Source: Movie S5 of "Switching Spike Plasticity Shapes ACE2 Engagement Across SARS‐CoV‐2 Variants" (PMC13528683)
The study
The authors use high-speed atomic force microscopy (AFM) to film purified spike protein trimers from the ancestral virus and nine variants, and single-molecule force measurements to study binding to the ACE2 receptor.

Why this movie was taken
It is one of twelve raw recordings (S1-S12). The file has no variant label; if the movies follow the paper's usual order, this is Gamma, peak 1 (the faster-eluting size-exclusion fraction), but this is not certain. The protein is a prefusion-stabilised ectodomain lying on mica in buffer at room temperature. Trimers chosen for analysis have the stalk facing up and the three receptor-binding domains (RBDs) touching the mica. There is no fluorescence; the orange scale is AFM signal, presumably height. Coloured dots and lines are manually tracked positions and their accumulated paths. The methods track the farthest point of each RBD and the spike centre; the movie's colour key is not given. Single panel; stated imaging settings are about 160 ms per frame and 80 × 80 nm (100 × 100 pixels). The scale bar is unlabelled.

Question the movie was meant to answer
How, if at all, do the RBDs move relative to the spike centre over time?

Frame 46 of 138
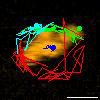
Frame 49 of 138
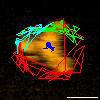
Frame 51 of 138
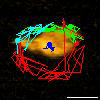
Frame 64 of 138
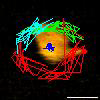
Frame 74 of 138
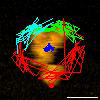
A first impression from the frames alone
The tall central peak is lost and an untracked fourth lobe appears: possible stalk toppling. Until about frame 40 a strong tall peak sits at or beside the centre marker. It is dim by frame 44, and later tall spots are displaced from the marker, toward the open flank in frames 55, 59 and 71 and to another side in frame 75. In frames 87-94 the body shows a bulge about 10 nm from the centre in addition to the three directions assigned to arms. The notes treat the peak's fading and the leftover mass separately. Both could arise if the upward stalk or part of S2 leaned over onto the open flank. If so, the tracked 'centre' changes meaning mid-movie, and reach before and after about frame 44 is not strictly comparable. The tilt is inference; a leftover S1 domain such as the NTD could also make the bulge.

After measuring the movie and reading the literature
Spike's tall central peak fades; toppling not shown
In one filmed spike trimer the tall spot at the middle is seen in 42 of the first 43 frames, only on and off until frame 77, and in none of frames 78-110 while the arms keep their height, but the side bulge blamed on a fallen stalk strengthens some 30 frames later, so toppling is not shown.

The decisive test, raw height with tip-force channels, cannot be run on this file, and the timing test came out against the proposed toppling.

What is seen is a trimer with three moving arms around a taller core, whose summit is lost. With the tracking marks masked, the core's upper level is 0.79-0.83 up to frame 43 and 0.57-0.64 afterwards, while the arms stay at 0.53-0.56. A tall spot is present in 42 of 43 early frames, 10 of 34 frames from 44 to 77, and 0 of 33 from 78 to 110. Global rescaling would have dimmed the arms too, and laying late tracks over early frames barely lowers the peak (0.84 against 0.88). A bright summit is visible again in frame 137, when a track is removed.

The intermittent spots are not all in the old place. Two lie about 2 nm from it, others 5-13 nm away. Masking alone can shift the peak by about 4 nm, so the first reader's displaced spots are partly upheld.

The fourth lobe is there in frames 87-94, at core height. Yet flank signal is 0.19 before frame 44, 0.21 and 0.20 after, and rises to 0.28 and 0.32 only from frame 74. A weak negative relation between peak and flank after frame 44 favours toppling slightly, but both drift with time. The earlier paper describes the stalk as invisible in the downward pose, so the summit may be S2 core; that is inference.

Of five other movies, none shows the full sequence. S2 alone shows a shallower dip, 0.90 to 0.75 and back to 0.91, in a window chosen after the fact. In S4 peak height follows total signal, which speaks against a core-specific change there.

Rocking or flattening of the core is my preferred account at about 45%. Tip compression or feedback is close at 35%, helped by slightly softer falling edges and noisier background later. Toppling is about 15%. The cause is untested.

The source text I read does not mention it; its figures could not be viewed. The nearest paper opened, PMC9789309, describes sideways and downward trimers; what is left as new is summit loss within one tracked trimer. The practical caution applies to this movie only: a summit-based centre is less secure after frame 44, and no error in reported reach was shown.

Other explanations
1. Tip or feedback effect, about 35%: force, setpoint or tip change that compresses or under-tracks the tallest, softest feature. For: only the tallest feature is lost; background variability rises (0.018 to 0.038); falling-edge gradients soften slightly (-0.113 to -0.098) while rising edges do not (0.116 to 0.125), a mild trailing asymmetry. Against: arm heights and visible area stay the same; row-to-row jitter falls (0.073 to 0.055), though peak loss alone could lower it.
2. Stalk or S2 toppling onto the open flank, about 15%. For: sideways poses with the stalk on mica are documented (PMC9789309); some tall spots at 57 and 59 move toward the flank; weak negative correlation within frames 44-110. Against: no flank increase at frame 44; bulge only core-high; the earlier paper's legend calls the stalk invisible in the downward pose, so the summit may not be the stalk.
3. Trimer-interface opening with core collapse, about 5%: fits a faster-eluting open fraction if this is Gamma peak 1; nothing here distinguishes it.
4. Display scaling or occlusion alone, under 3%: contradicted by flat arm brightness and the imposed-mask test.

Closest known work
PMC9789309 (passages opened) is nearest: the same group's HS-AFM of Wuhan spike on mica, with sideways (tilted stalk on mica) and downwards (stalk perpendicular) trimers, simulated images and stalk tracking. Same: technique, protein class, tilted pose. Left as new: loss of the central summit within one tracked trimer; I found no passage there reporting a pose change within a molecule, but its movies and figures were not viewed.
PMC7665311 (passages opened): three stalk hinges and heads tilted up to about 90 degrees on virions, by cryo-ET and simulation. Same: flexibility. Differs: membrane-anchored, static images.
PMC10013288 (not opened; search result only): HDX-MS of spike opening.
Lim et al. 2021, an HS-AFM spike paper listed in the references of PMC9789309, was not opened and is the main gap.

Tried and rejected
Display rescaling. Overlay occlusion as the cause. Repeated or spliced frames. Flank gain at frame 44 (absent). Late distances from the blue marker (marker finder unreliable once the trace accumulates). The lower-edge measure of the body (68.5, 63, 68, 62.5, 63, 62, 67, 64.5 by period) showed no step at frame 44 and is confounded by traces and the red arm. Whole-length comparison in S1, S6, S7, and the S2 rise at frame 297, which coincide with trace coverage or removal.

